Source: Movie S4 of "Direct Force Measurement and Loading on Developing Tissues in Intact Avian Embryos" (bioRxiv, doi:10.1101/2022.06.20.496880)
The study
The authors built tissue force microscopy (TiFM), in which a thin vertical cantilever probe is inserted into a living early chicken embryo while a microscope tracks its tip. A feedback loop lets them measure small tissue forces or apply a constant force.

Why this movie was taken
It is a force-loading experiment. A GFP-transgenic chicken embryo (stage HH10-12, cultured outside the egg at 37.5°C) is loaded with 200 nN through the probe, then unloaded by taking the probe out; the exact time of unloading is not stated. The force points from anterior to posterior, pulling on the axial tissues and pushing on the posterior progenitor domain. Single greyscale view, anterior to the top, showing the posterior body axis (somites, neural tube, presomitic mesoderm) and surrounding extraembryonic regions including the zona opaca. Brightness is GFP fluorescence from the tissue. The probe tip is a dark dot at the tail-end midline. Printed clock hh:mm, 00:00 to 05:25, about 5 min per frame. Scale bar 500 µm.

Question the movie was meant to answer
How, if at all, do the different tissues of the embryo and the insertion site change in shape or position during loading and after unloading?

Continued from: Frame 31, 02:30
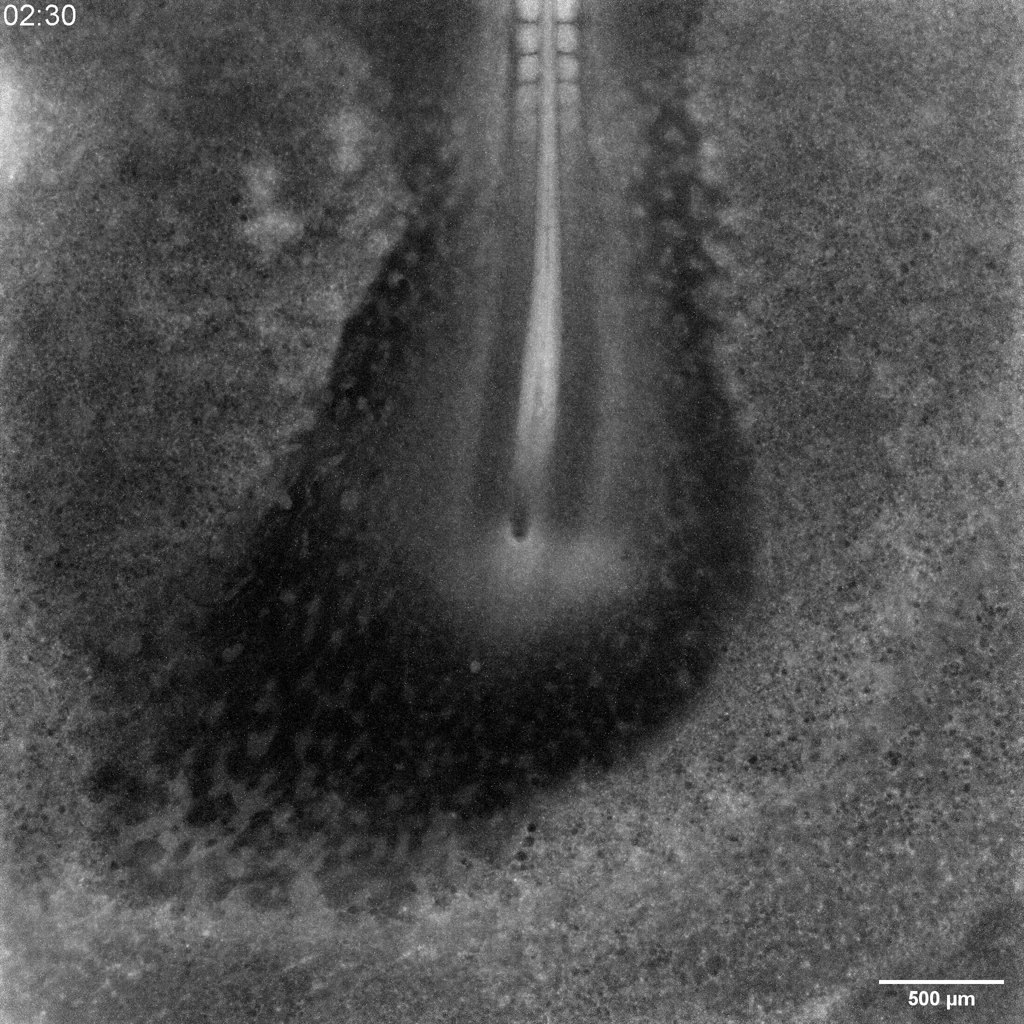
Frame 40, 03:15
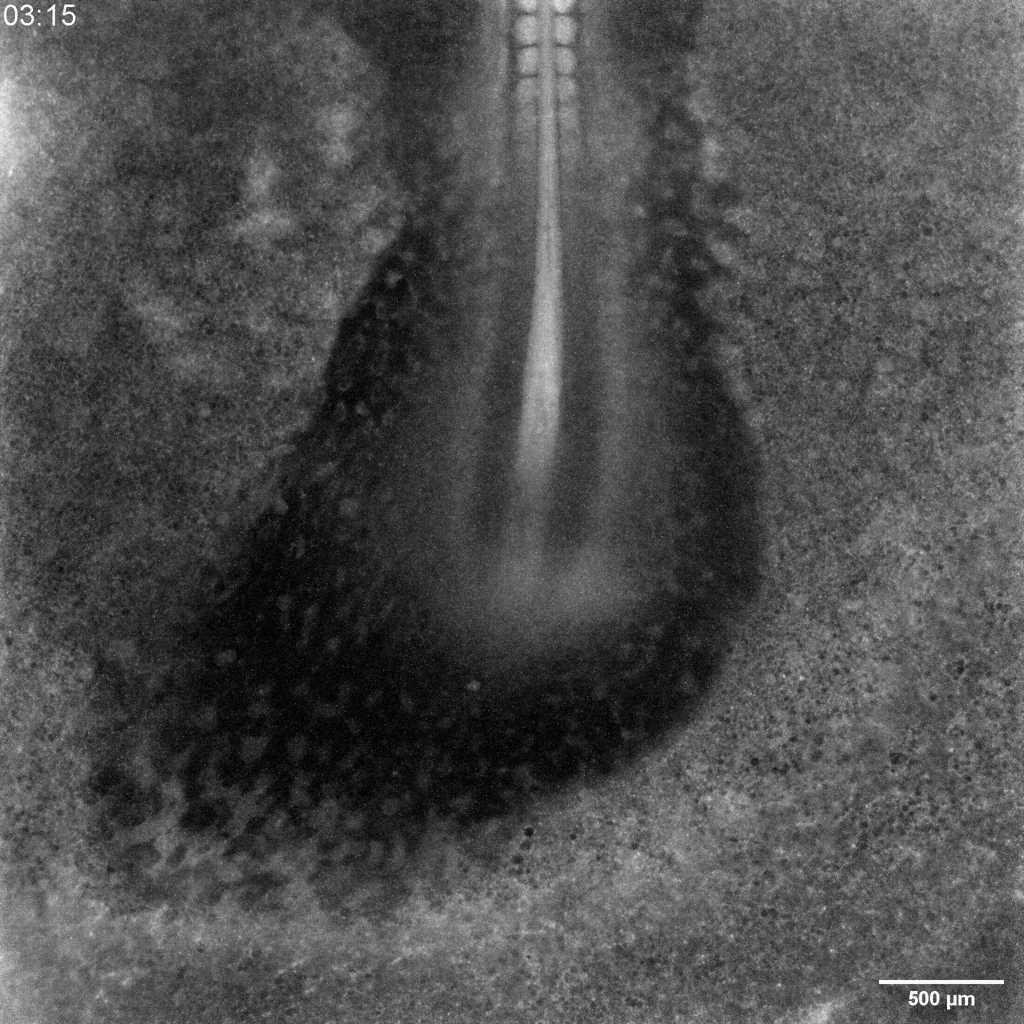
The axis first yields and stretches, then is released, but much of the surrounding tissue keeps its new position. By 02:40 the probe has driven another 230 µm or so tailward, with a longer slit ahead of it. The neural tube is dragged along: its bright spot moves about 80 µm tailward by 02:45 while the somites stay put, so strain now reaches well forward into neural tissue. Pellucida cells behind the tail end are pushed back too, by about 30-40 µm.

By 02:45 the probe has come back about 140 µm, and by 02:50 it is gone, so unloading probably falls between 02:40 and 02:50. The narrow wound it leaves lies about 60 µm forward of its 02:45 position, so tissue around the hole probably springs back. The neural spot and the pellucida behind do not rebound, which confines any visible elastic recovery to the insertion site; part of the probe's return may be instrument movement. In briefly pulled embryos the bulk of the axis recoils elastically, with about 200 µm of extension retained at the posterior end and less recoil in the extraembryonic tissue (PMC11466625). The longer loading here may have left more time for remodelling.

The slit fades within about 15 min, leaving a faint continuous strip between neural tissue and progenitors. Elastic closure probably comes first; this view cannot show whether cells have healed the wound. The speck ends nearly 80 µm further back. The bright block where the probe was stays in place after withdrawal, so its shape does not report progenitor compression.

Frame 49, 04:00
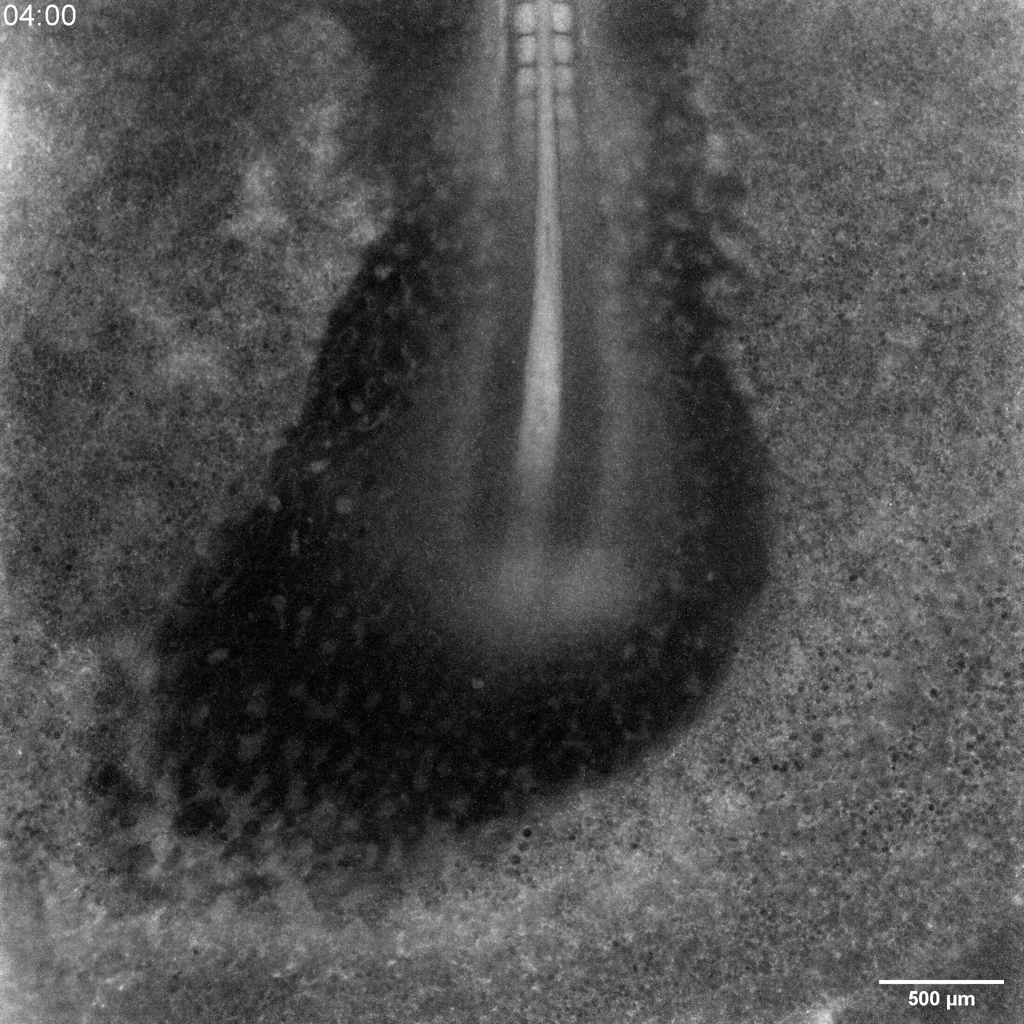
The unloaded embryo keeps its residual deformation while growth and patterning continue. The spot in the neural tube, the pellucida cells behind the tail end and the speck barely move in 45 min, so no slow return toward the original shape is apparent. The somites instead shift about 45 µm forward, so the axis between them and the neural spot lengthens at roughly 1 µm/min by displacing its anterior part. A further somite boundary sharpens at the front of the PSM, which suggests that segmentation continued through loading and withdrawal.

The faint strip between the neural tissue and the progenitor region persists without reopening. The tissue is still thin or dim there, so mechanical closure has not become visible full repair. The bright patch at the tail end stays exactly fixed, as light from the probe holder would, and is no guide to whether the progenitors move.

Beside the PSM, the area opaca border retreats outward by some 45 µm on one side and about 20 µm on the other, carrying neighbouring cell clusters with it. This slow outward movement was already under way before withdrawal and has only quickened gradually, so ordinary spreading of the extraembryonic tissue fits better than release of load-induced tension, although relaxation could add to it.

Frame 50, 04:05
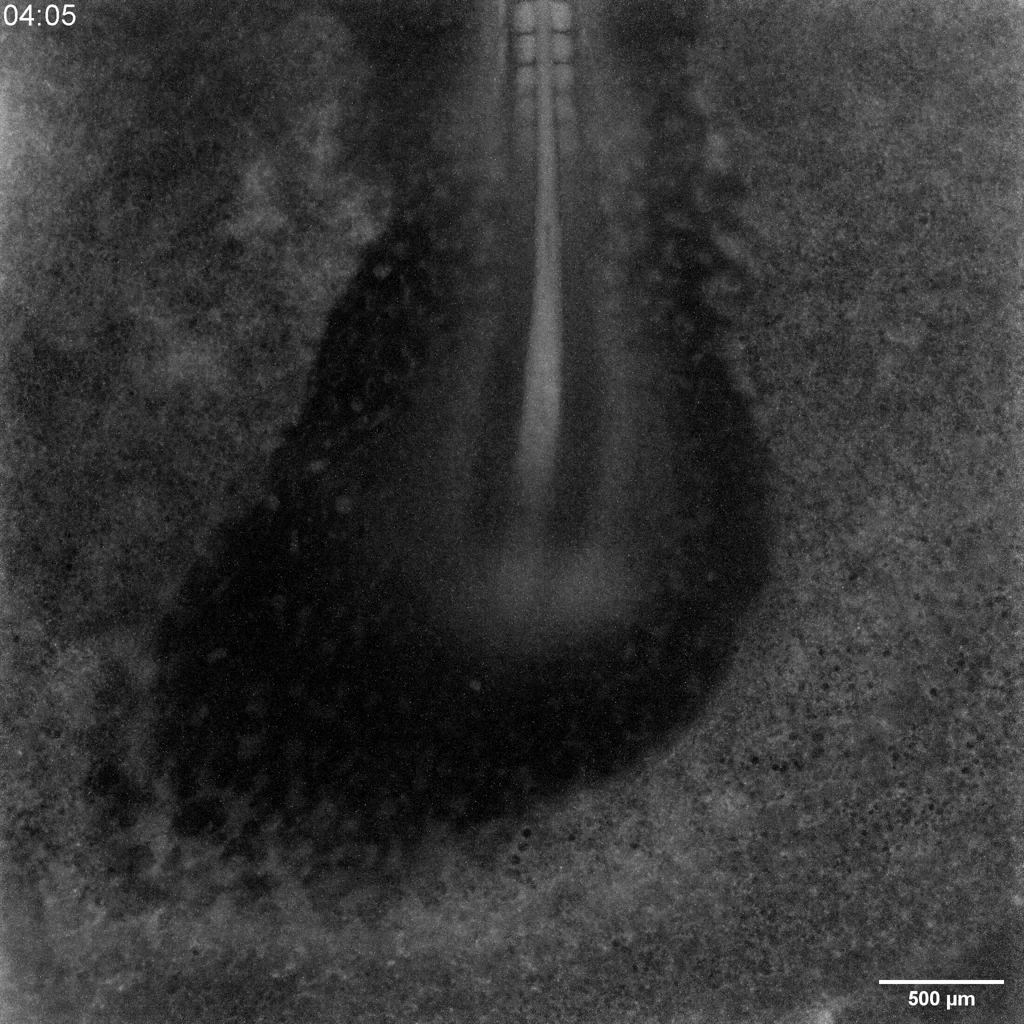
The unloaded embryo is mechanically quiet over these 5 min. The spot in the neural tube, the end of the neural tissue and the somites hold position to within about 5-10 µm, so there is neither a second phase of recoil nor a measurable step of elongation. At the roughly 1 µm/min seen over the previous 45 min, growth would add only about 5 µm, too little to resolve here.

The faint strip between the neural tissue and the progenitor region stays continuous, with no reopening of the insertion site and no visible further repair. The area opaca border and the cell clusters in the pellucida also stay put. The speck in the pellucida shifts by perhaps 10 µm, too little to establish independent movement.

The tail end and the probable blood-island clusters look fainter, but the whole field dims together, as at 01:40, so this does not indicate GFP loss, cell death or thinning.

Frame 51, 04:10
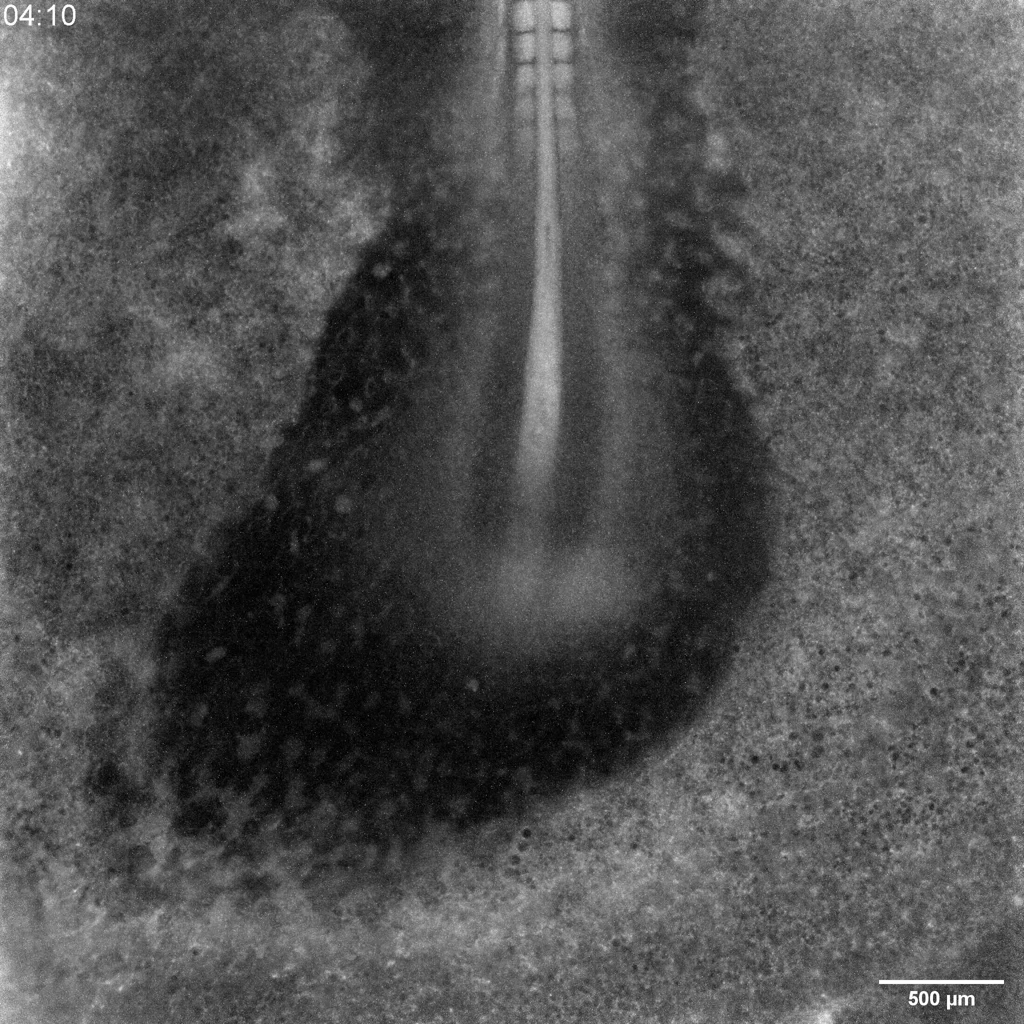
The unloaded embryo stays mechanically quiet: the somites, the spot and rear end of the neural tissue, and the area opaca border all hold position to within about 5-10 µm. Elongation at roughly 1 µm/min would be hidden at this interval, so growth need not have stopped, but any remaining elastic recoil must be very small. The residual deformation is therefore still best read as viscous remodelling plus growth.

The faint strip joining neural tissue to the progenitor region shows more clearly and remains continuous, with no reopening and no visible thickening that would indicate further repair. The speck in the pellucida shifts about 10 µm, mainly sideways, so it is not following any axial movement; it may be a loosely attached cell or cluster.

The tail end and the probable blood-island clusters regain their brightness along with the whole field, which supports the view that the dimming at 04:05 was an imaging effect rather than cell loss, and the clusters are still in place.

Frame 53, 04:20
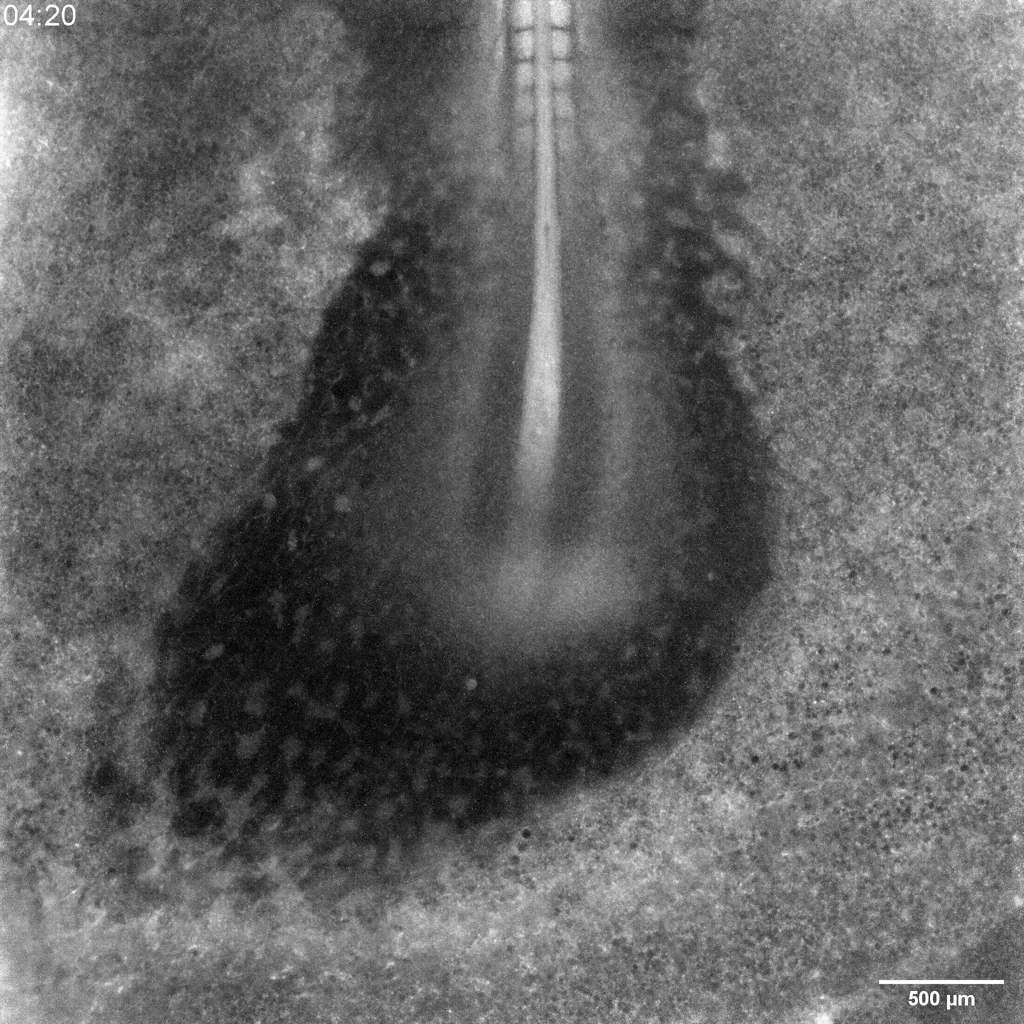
The unloaded embryo stays close to mechanical equilibrium, with patterning and slow growth the only likely activity. The spot in the neural tube and the area opaca border hold position to within about 10 µm over 10 min. The somites edge forward by perhaps 10-15 µm, the direction expected if elongation continues to displace the anterior axis, but this is near the limit of what can be measured. With no further recoil about 90 min after probe withdrawal, the remaining deformation looks lasting on this timescale, fitting viscous remodelling plus growth.

The strip between neural tissue and the progenitor region stays continuous and dim, so the former insertion site neither reopens nor visibly thickens. The speck behind stops its sideways shift and looks rounder, as a loosely attached cell or cluster might, although focus could also do this. The youngest somite boundaries and the tail end look clearer, but the whole field brightens, so neither proves new segmentation or cell gain.

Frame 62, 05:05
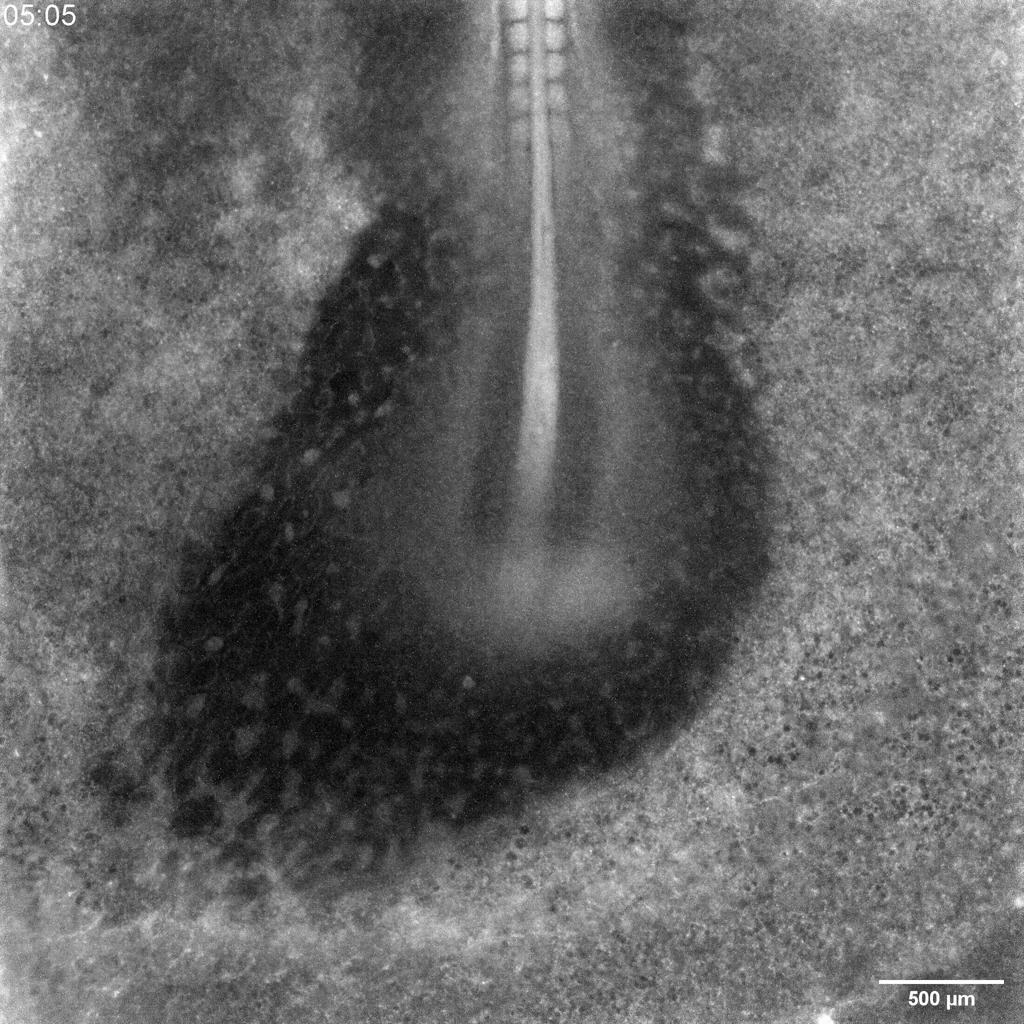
The unloaded embryo keeps lengthening slowly by displacing its anterior part forward, while the tail end holds. The somites move about 35 µm forward in 45 min, but the spot in the neural tube stays put and the pellucida behind the tail end and the speck shift forward by only about 5-10 µm. The axis between the somites and the neural spot therefore extends at roughly 0.8 µm/min, close to the 1 µm/min seen before 04:00. No elastic return of the neural tube is visible, and the lasting shape still fits viscous remodelling plus growth.

The strip between neural tissue and the progenitor region remains continuous, and its front part brightens, so that the bright neural end appears to advance tailward by about 60 µm. Neural tissue may be thickening or extending into the stretched region; the rear part of the strip changes much less. A further somite boundary has become clear in the anterior PSM, and a fainter one is appearing behind it on both sides.

Pellucida cell clusters beside the PSM travel forward about 20-35 µm, rather like the somites. The area opaca on one side still moves outward, by about 15-25 µm, more slowly than before. Coupling to the elongating axis, or shared tissue drift, probably explains the forward movement better than continued relaxation of tension.

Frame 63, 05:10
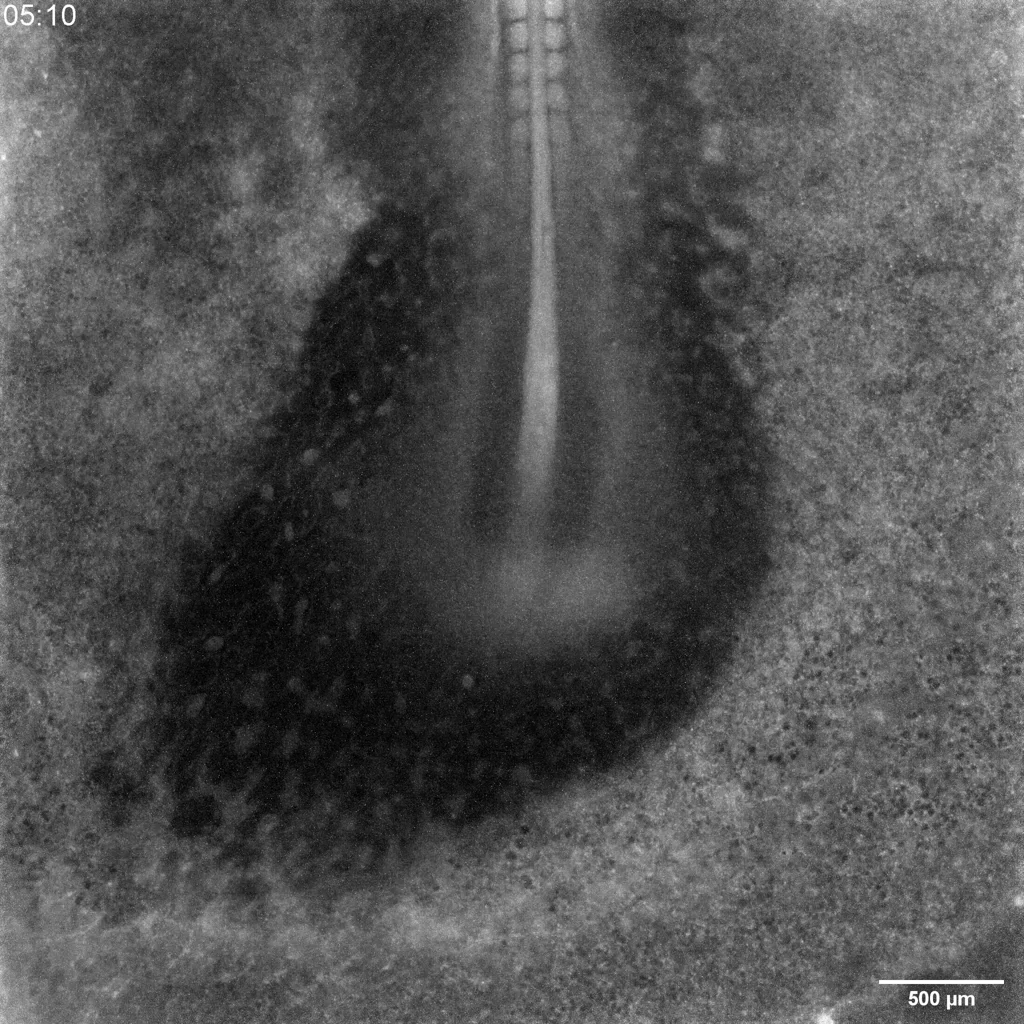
The unloaded embryo shows no measurable shape change over these 5 min. The somites, the spot and rear end of the neural tissue, and the area opaca border all hold position to within about 5-10 µm. At the roughly 0.8 µm/min of extension estimated up to 05:05, growth would add only about 4 µm, so elongation may well continue unseen, while any remaining elastic return must be very slow.

The speck in the pellucida and the neighbouring cell clusters also keep their places and their spacing. The forward drift of the clusters over the previous 45 min is therefore gradual, with no sudden release of tension here.

The strip between neural tissue and the progenitor region stays continuous, neither reopening nor visibly changing over this interval, and the faint newest somite boundary is no clearer. The tail end and clusters look fainter, but the whole field dims together as at 04:05, so this does not indicate cell loss or thinning.

